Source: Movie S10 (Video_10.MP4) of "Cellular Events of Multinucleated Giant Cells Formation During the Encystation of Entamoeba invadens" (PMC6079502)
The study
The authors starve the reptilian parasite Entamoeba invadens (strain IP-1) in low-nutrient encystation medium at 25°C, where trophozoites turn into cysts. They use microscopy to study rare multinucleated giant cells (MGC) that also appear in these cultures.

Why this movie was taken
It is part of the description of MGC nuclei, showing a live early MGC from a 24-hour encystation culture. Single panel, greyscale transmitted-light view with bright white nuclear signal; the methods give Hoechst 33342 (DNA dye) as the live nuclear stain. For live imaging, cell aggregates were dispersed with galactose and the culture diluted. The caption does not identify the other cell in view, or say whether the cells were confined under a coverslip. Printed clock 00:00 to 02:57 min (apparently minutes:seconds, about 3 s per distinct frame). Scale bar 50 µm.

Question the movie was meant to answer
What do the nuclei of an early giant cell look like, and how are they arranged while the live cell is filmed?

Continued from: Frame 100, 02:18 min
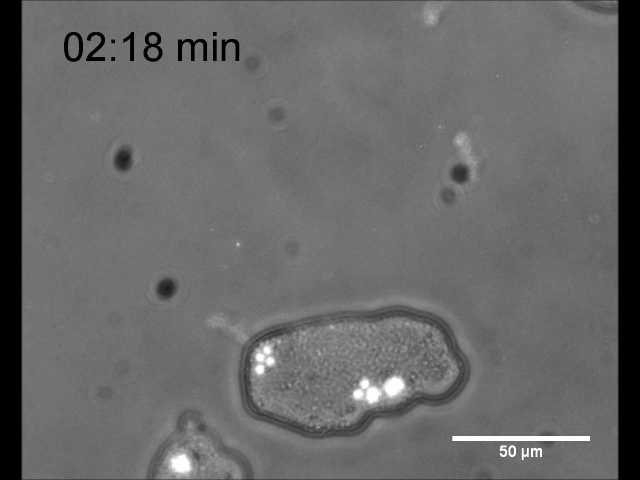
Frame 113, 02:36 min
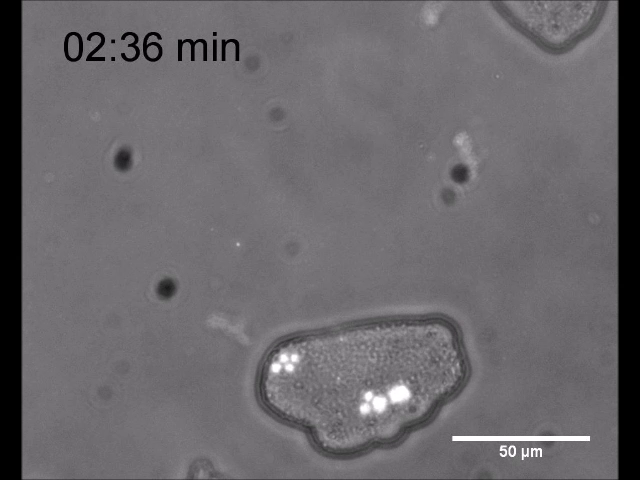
The giant cell abandons its single leading end and turns its cytoplasm out through one flank. By 02:24 a pale bulge opens just ahead of the larger-nuclei group; the pointed tip blunts and its shoulder fills out by 02:27, but that end barely advances. The flank beside the same group then forms a second small granule-poor bulge at 02:30, and by 02:36 a broader, mostly granular lobe stands about 9 µm beyond the old margin. The rear still draws in about 5 µm, fitting rear contraction with new weak points in the cortex.

The four-nucleus group moves about 7 µm forward and turns by roughly 40° with its neighbours kept, suggesting loose cohesion or local shear. The other group shifts about 4 µm without entering the new lobe. All eight bodies persist.

The withdrawing rear now clears the stationary pale strand altogether, leaving a gap; no attachment holds the cell back there.

The trophozoite's nucleus leaves view. Another granular cell enters in pulses, its front advancing about 15 µm; its nuclei are out of view, so its type is unknown.

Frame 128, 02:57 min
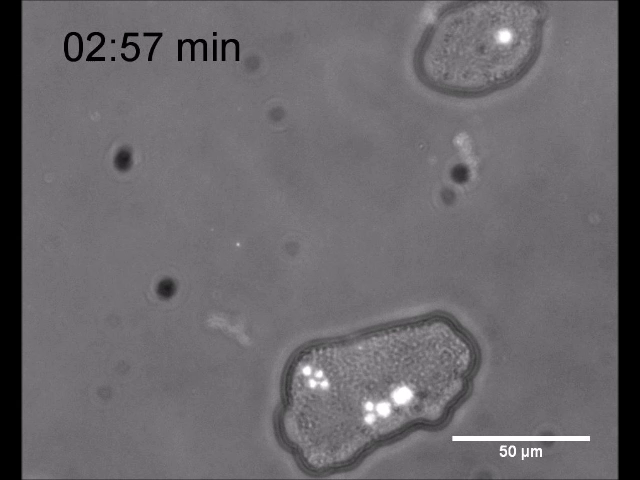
The giant cell keeps squeezing its rear forward, and this slow contraction now brings its two nuclear groups closer. The rear margin draws in about 7 µm, while the four-nucleus group moves about 12 µm (near 0.6 µm/s) and turns steadily by some 65° in the same direction as before, its members keeping their order. Local shear or loose cohesion could both do this. The larger-nuclei group shifts only 1–4 µm, so the groups' spacing falls from about 36 to 26 µm, but they do not merge.

The flank lobe extends beyond its old tip, and by 02:57 a granule-poor bulge fills the former notch on its rear side, a new bleb-like outlet. All eight bodies persist: over three minutes this early giant cell redistributes nuclei, with no visible nuclear division, nuclear fusion or cell fusion.

The entering cell shows one nuclear signal, making it probably another trophozoite. Its nucleus travels about 14 µm between 02:48 and 02:57, and it remains well separate; the first trophozoite has left view.

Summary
The giant cell keeps many nuclei in one unwalled, motile cytoplasm. Its movement fits bleb-driven amoeboid motility: one margin draws in, a granule-poor bulge opens elsewhere, and granular cytoplasm fills it; blebs and pseudopods are also usual at the front of *E. histolytica* trophozoites (PMC6117912). Actomyosin contraction is the probable driver but is unlabelled. Nuclei behave as loosely held cargo. They start in one cluster (00:00), and a sideways surge divides them into three groups (00:39–00:42). Flow brings two groups together by 01:03, then exchanges neighbours at 01:12. Later lobes often fill without taking in nuclei (01:33–01:57), so shape change and nuclear transport are only partly coupled. From 02:03 slow translocation carries both groups, and rear contraction brings them closer by 02:57 without merging them.

A probable trophozoite touches the giant cell at about 00:21, crawls along it and frees its main body by 01:24. A faint strand seen between them afterwards was there from the start and never moves, so it is stationary material, not a link. No fusion, nuclear division or cytokinesis is visible.

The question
The movie answers this partly. Arrangement is clear: the nuclei begin as an off-centre cluster (00:00), divide into groups (00:39–00:42), and end as two groups of four (01:39, 02:57), often near the margin. They have no fixed pattern; cytoplasmic movement rearranges them within seconds.

Appearance is less clear. Eight Hoechst-stained bodies persist throughout, compact and mostly round: six small (about 3 µm), one intermediate (about 5 µm) and one largest (about 6–7 µm). Saturation and overlap could hide further nuclei and do hide chromatin structure, ploidy and mitotic stage. One cell over three minutes cannot show whether this arrangement is typical or how the cell became multinucleated. In the study's companion films, a 48-hour giant cell carries many more small nuclei in scattered clusters and a 72-hour one holds them in a single patch, but these too are single cells.

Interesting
1. Unequal nuclei. The largest body is about as broad as the trophozoite's nucleus, one is slightly smaller, and six are roughly half that width. This could mean different DNA content, successive divisions, mixed origins or overlap. Variable DNA content is plausible: *E. invadens* trophozoite nuclei hold about 40 times the DNA of cyst nuclei (PMC2500184). The difference is clear; its meaning is uncertain. Test with unsaturated confocal stacks, DNA quantification and a nuclear-envelope marker.

2. A persistent group of four. Four small nuclei already lie side by side at 00:12, are swept aside together at 00:39–00:42, and turn in order late on (about 105° from 02:18 to 02:57). They could be linked, perhaps as siblings, or simply share a sheltered flow. I am confident of the cohesion, not its cause; they line up and regroup in the surge, so any link is flexible. Cytoplasmic microtubules are an unlikely link, since microtubules are solely intranuclear in *E. histolytica* (PMC5986921). Test by imaging and disrupting actin, tracking granule flow and following nuclear lineage.

3. Contact without fusion. The cells stayed in contact for about a minute, then separated. Contact alone may be insufficient for fusion, or this pair may have been incompetent. Trophozoites can also act as helpers that sever the bridge of a dividing *Entamoeba* (PMC2659751), but no bridge forms here, so no such role is shown. Non-fusion here is well supported; generality is unknown. Test by mixing differently labelled populations at several encystation times and scoring content exchange.

